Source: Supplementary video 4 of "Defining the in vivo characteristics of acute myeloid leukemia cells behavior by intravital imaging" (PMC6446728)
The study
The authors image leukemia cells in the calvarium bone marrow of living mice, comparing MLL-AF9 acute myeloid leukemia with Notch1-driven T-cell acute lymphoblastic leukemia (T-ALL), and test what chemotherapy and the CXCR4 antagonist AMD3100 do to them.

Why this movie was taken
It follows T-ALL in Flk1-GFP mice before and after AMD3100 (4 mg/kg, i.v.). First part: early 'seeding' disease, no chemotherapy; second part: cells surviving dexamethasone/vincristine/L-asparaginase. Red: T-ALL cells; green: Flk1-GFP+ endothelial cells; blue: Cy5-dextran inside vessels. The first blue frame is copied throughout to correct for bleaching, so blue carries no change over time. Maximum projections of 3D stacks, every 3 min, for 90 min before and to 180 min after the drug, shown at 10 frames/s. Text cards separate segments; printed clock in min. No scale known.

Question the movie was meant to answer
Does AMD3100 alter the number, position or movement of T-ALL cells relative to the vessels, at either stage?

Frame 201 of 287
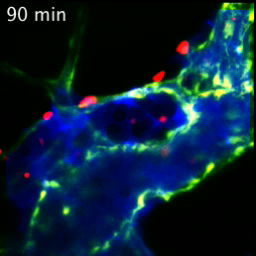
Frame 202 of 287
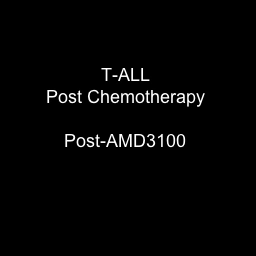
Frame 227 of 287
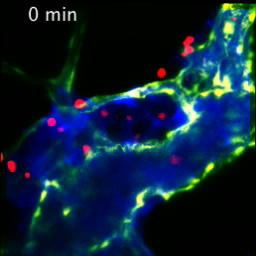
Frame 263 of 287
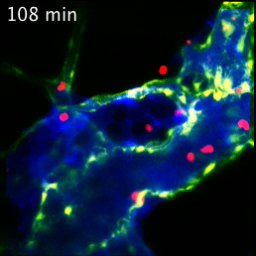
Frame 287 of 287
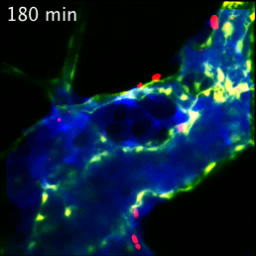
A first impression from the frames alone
Surviving T-ALL cells repeatedly visit one endothelial spot that could be a local exit portal. Seen: after the drug a large cell lies against this corner at 57 min, a cell overlaps its Flk1-GFP+ wall at 81 min, a faint one sits beside the knot at 105-108 min, another overlaps the wall at 129 min and another overlaps the knot at 180 min. Cells appear over the adjacent wide lumen in the same period. Established: leukocytes can cross endothelium at preferred hotspots. Inference: cells leave the island through a permissive, remodelling endothelial site. No crossing is resolved, and the island is small enough that repeated visits could be chance.

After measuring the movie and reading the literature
Leukemia cells leave beside a reshaping vessel wall
In one mouse given a mobilizing drug, three leukemia cells met at one corner of a marrow island and two were gone within about 12 minutes, one perhaps into the blood vessel, just before the wall there changed shape; the "repeated visits" first reported are mostly one cell lingering.

What cannot be tested comes first. Without the z-stack, junction labels or a vehicle control, neither crossing nor cause can be shown. The one causal control I could run went against a general effect: walls did not change in any of 18 other site-windows where cells lingered.

The first reader proposed that surviving T-ALL cells repeatedly visit one bright endothelial corner after AMD3100, and that it is an exit portal. The contacts are real, but three of the five cited are probably one cell that stayed about 72 min. A second visitor turned back. Other wall sectors were as busy in earlier windows, and a cell lingered at this end before the drug. No preference can be claimed.

Tracking exposed one event worth more. At 54-57 min three island cells converge on the corner. At 60 min red spans the upper wall and inner knot; at 63 min there are again three bodies, one on the lumen side; by 69 min one remains. Red at the corner is roughly constant from frame 245 to 248, rises by 10 k at 249, then falls by 20-28 k, somewhat more than one isolated cell (12-19 k); lumen-side red jumps from 2.5 to 17 k in one step. This is a candidate intravasation, n = 1. But two of the three bodies that appear suddenly in this lumen region do so away from the corner, so a blood-borne arrival is a serious rival.

The wall there then changes. A thick Flk1-GFP strand separates into two, with the straggler beside or between them. Its pattern is stable through frame 249, then correlation falls to about 0.5 by 257 and 0.25 by 273, while control walls stay at 0.82 or more. The corner is the most changed wall in the two intervals after the event and ordinary in the three before, and it is the only 1 of 180 site-windows below 0.7. Drift does not explain it. The wall may have loosened first, the lodged cell may deform it, or local focus may contribute.

The paper reports mobilization into the lumen of this field (Figure 2e; video 4 legend), but nothing I saw gives exit sites or a wall change. The same group described intravasation and vessel remodelling in AML; shared exit sites are known for neutrophils. One event, one site, one mouse: at most a new case of a known kind. The original z-stack at frames 245-257 would decide it.

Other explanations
1. Chance contact and lingering in a small island (about 65% for the visit pattern). For: one cell accounts for 3 of 5 cited contacts; other sectors were as busy earlier; a cell sat at this end before the drug. Against: does not explain the wall change.

2. The lumen-side cell came with the blood, and island cells moved out of the imaged depth or into the vessel mesh above (about 40% for the 248 event). For: 2 of 3 sudden lumen bodies appear away from the corner; other lumen cells are first seen at the right edge, (253,97) in 247, (252,139) in 260; red rises at 249. Against: three bodies before and after, and red on the knot in 247.

3. Focus change or local deformation explains the wall change (about 30%). For: other regions changed in earlier intervals, such as (38,217); the mesh beside the corner changes too. Against: drift 0.5 px or less, control walls 0.82 or more, timing just after the cluster.

4. Spontaneous or drug-driven remodelling unrelated to the cells (about 30%). For: no vehicle control; 0 of 18 other occupied windows changed. Against: place and time coincide; wall pixels within 15 px of the corner are 697 of 18,831, 3.7%, though the site was chosen after the fact.

5. A portal persisting through the movie (about 10%). For: a later lower-wall body at (177,128) then (171,143) in 276-277. Against: the second visitor turned back; visit frequency is not special.

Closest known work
Nearest opened: PMC5766835 (by keyword), same group, reporter and bone: intravasation and extravasation of healthy cells and vessel remodelling in AML. What is left as new: T-ALL cells after AMD3100, several at one spot, and a wall change at that spot just afterwards.

PMC6446728 (opened): source; same field, reports mobilization into vessels, no exit-site or wall analysis.

PMC6456621 (opened by keyword): neutrophils share hotspots when leaving vessels, intravital. Opposite direction, other cell and tissue.

PMC8437435 (opened by keyword): junctional endothelial protrusions as transmigration hotspots. Inflamed endothelium, not marrow exit.

PMC10407253 (abstract only): first-wave neutrophils trigger hotspots used by later ones. Different cell and direction.

PMC13196212, PMC12399421 (abstracts only): TMEM doorways, local vessel opening for tumour intravasation. Solid tumours, macrophage-dependent.

PMC11294460 (abstract only): dendritic cells breach lymphatic endothelium at multicellular junctions. Different vessel and cell.

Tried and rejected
- Five independent visits: rejected; 3 of 5 are probably one cell.
- Preferred by visit frequency: rejected by sector counts.
- Corner used only after the drug: rejected.
- Cell contact by itself changes the wall: rejected; 0 of 18 other occupied site-windows changed.
- Lumen cells in the same period as proof of exit: rejected; 2 of 3 sudden lumen bodies are not at the corner. My earlier statement that frame 248 was the only exception to edge entry was too strong.
- Exact conservation of red: not met at frame 249.
- Whole-field drift: rejected.
- Red excess over a temporal percentile as a detector: gave false objects on the moving yellow wall; replaced by red minus green.
- First script failed on an import.

